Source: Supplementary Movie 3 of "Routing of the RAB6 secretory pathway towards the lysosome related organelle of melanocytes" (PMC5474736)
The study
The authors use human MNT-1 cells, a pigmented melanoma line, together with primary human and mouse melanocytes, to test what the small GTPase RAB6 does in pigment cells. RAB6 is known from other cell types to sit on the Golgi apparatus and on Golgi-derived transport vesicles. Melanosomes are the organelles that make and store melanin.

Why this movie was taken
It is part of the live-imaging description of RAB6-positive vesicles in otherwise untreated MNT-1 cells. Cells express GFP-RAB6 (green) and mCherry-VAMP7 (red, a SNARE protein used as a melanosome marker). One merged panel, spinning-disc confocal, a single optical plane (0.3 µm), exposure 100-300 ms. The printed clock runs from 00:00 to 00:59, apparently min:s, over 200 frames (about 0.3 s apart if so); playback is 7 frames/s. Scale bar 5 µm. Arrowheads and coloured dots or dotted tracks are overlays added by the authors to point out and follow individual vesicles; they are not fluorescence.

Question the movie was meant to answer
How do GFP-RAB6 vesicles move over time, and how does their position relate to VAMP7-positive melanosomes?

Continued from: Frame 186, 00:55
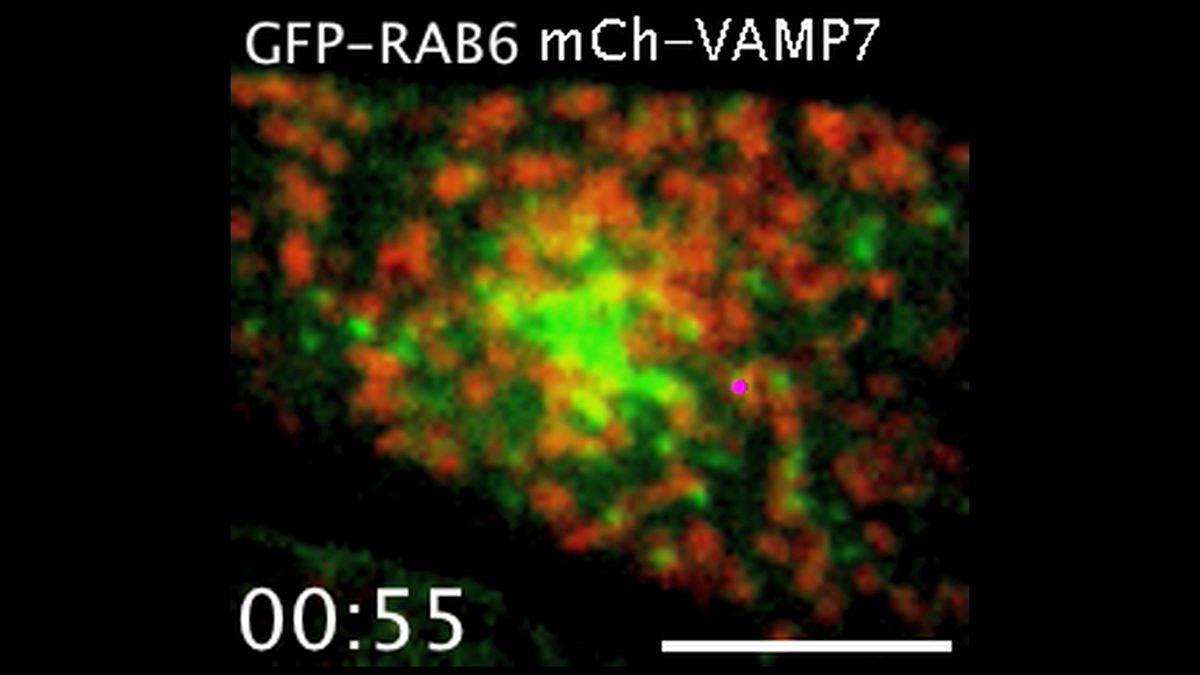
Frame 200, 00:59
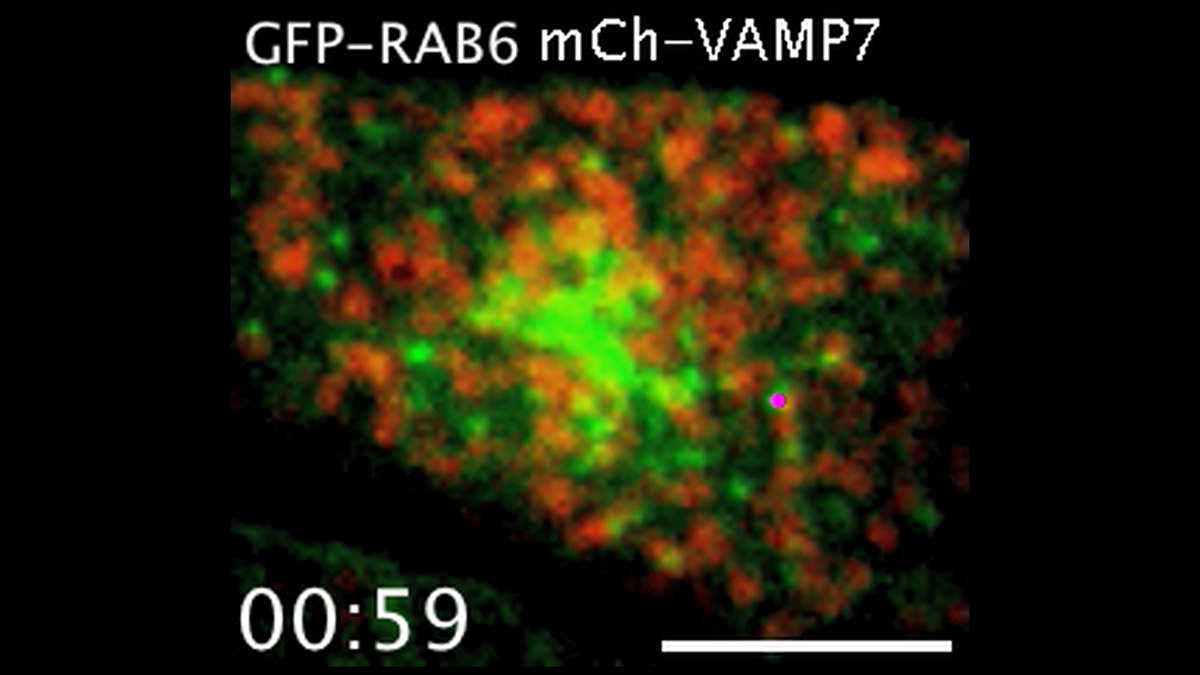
The newly marked RAB6 carrier's arrival at the VAMP7 cluster proves to be a pause, not a lasting dock. It holds nearly still for about a second, moves roughly 0.7 µm farther from the Golgi in about a second and a half, then wobbles within about 0.3 µm beside another VAMP7 organelle. This fits a motor disengaging and re-engaging, though a weak tether giving way could look the same.

In the VAMP7-poor cytoplasm, the bright RAB6 spot rounds up, then becomes dimmer and patchier without travelling; membrane fusion, separation of clustered carriers or defocus could each explain this.

On the far side, the dimmer, inner piece of the separated rod brightens and shifts about 0.4 µm toward the Golgi. The outer piece is lost, while RAB6 spots appear about 1 µm away, near VAMP7 organelles, and may include it.

The Golgi still holds most membrane-bound RAB6. Across the minute, carriers repeatedly paused beside melanosomes, which is compatible with delivery, but none unambiguously fused with one.

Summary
The Golgi of this pigment cell holds most membrane-bound RAB6 throughout and supplies small RAB6 carriers to cytoplasm crowded with VAMP7 organelles, mostly melanosomes. Carriers alternate between long pauses and short, fast bursts. Outward runs covered about 3 µm (00:01–00:03), 3 µm to the cell edge (00:12–00:15) and 4 µm (00:36–00:38), at 1.5–2 µm/s. Inward runs covered about 3.6 µm to the Golgi border (00:15–00:18) and 1.6 µm (00:20–00:22), the latter then reversing. These speeds fit motors on microtubules, probably kinesin outward and dynein inward, but neither motors nor tracks are labelled. A thin RAB6 process trailed one departing carrier for an instant (00:13), the closest view of budding. Around 00:32–00:47, two carriers left the Golgi's concave side on nearly the same course, and the first reached a VAMP7 cluster. Many VAMP7 contacts loosened within seconds, but RAB6 stayed with one isolated peripheral organelle for about 35 s. No fusion was certain.

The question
The movie answers the movement part clearly: RAB6 carriers move intermittently, in both directions, with occasional sustained runs between confined pauses. It answers the melanosome part partly. Carriers passed VAMP7 organelles without stopping (00:15), lingered beside them (first tracked carrier, 00:35–00:50), or arrived and overlapped (00:47–00:51). The strongest case is the isolated peripheral organelle: RAB6 stayed within about 0.4 µm of its centre for most of 00:13–00:48, moved with it, and left view alongside it, while the cell as a whole did not drift. However, VAMP7 organelles are dense: in the cytoplasm around that organelle, about four in ten had a RAB6 spot within 0.7 µm at any moment. Some carriers also paused away from them (00:28, 00:55), and one optical plane cannot separate overlap from contact. VAMP7 can also mark late endosomes and lysosomes. Lasting association is therefore supported; delivery of cargo is compatible with the movie but not shown.

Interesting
1. RAB6 membrane protrudes from nearly the same spot on the Golgi's upper lobe three times (about 00:13, 00:30–00:33 and 00:38–00:40), and two carriers share a course from the concave side. RAB6 carriers leave HeLa Golgi at a few fission hotspots (PMC5665954), so pigment cells may do the same. Confidence is moderate for repeated use and low for the mechanism. Mapping departures over many minutes against randomized exit positions, with labelled microtubules and myosin II, would test it.

2. RAB6 stays with one isolated VAMP7 organelle for about 35 s, sometimes overlapping it and moving with it. This could be a durable tether that precedes fusion, or serial visits by several carriers. Confidence is high for the association and low for the cause. Fast volumetric imaging with a luminal cargo, and photobleaching of the held RAB6 spot, would separate a held carrier from replacement, before and after removing candidate tethers.

3. RAB6 persists at the cell edge from about 00:14 to beyond 00:31, but a RAB6 spot was already there when the tracked carrier arrived, and another joined later. Carriers may gather at shared cortical docking sites before exocytosis. Confidence is moderate for gathering and low for docking. TIRF imaging with ELKS and a pH-sensitive secretory cargo, with and without ELKS depletion, would test it.

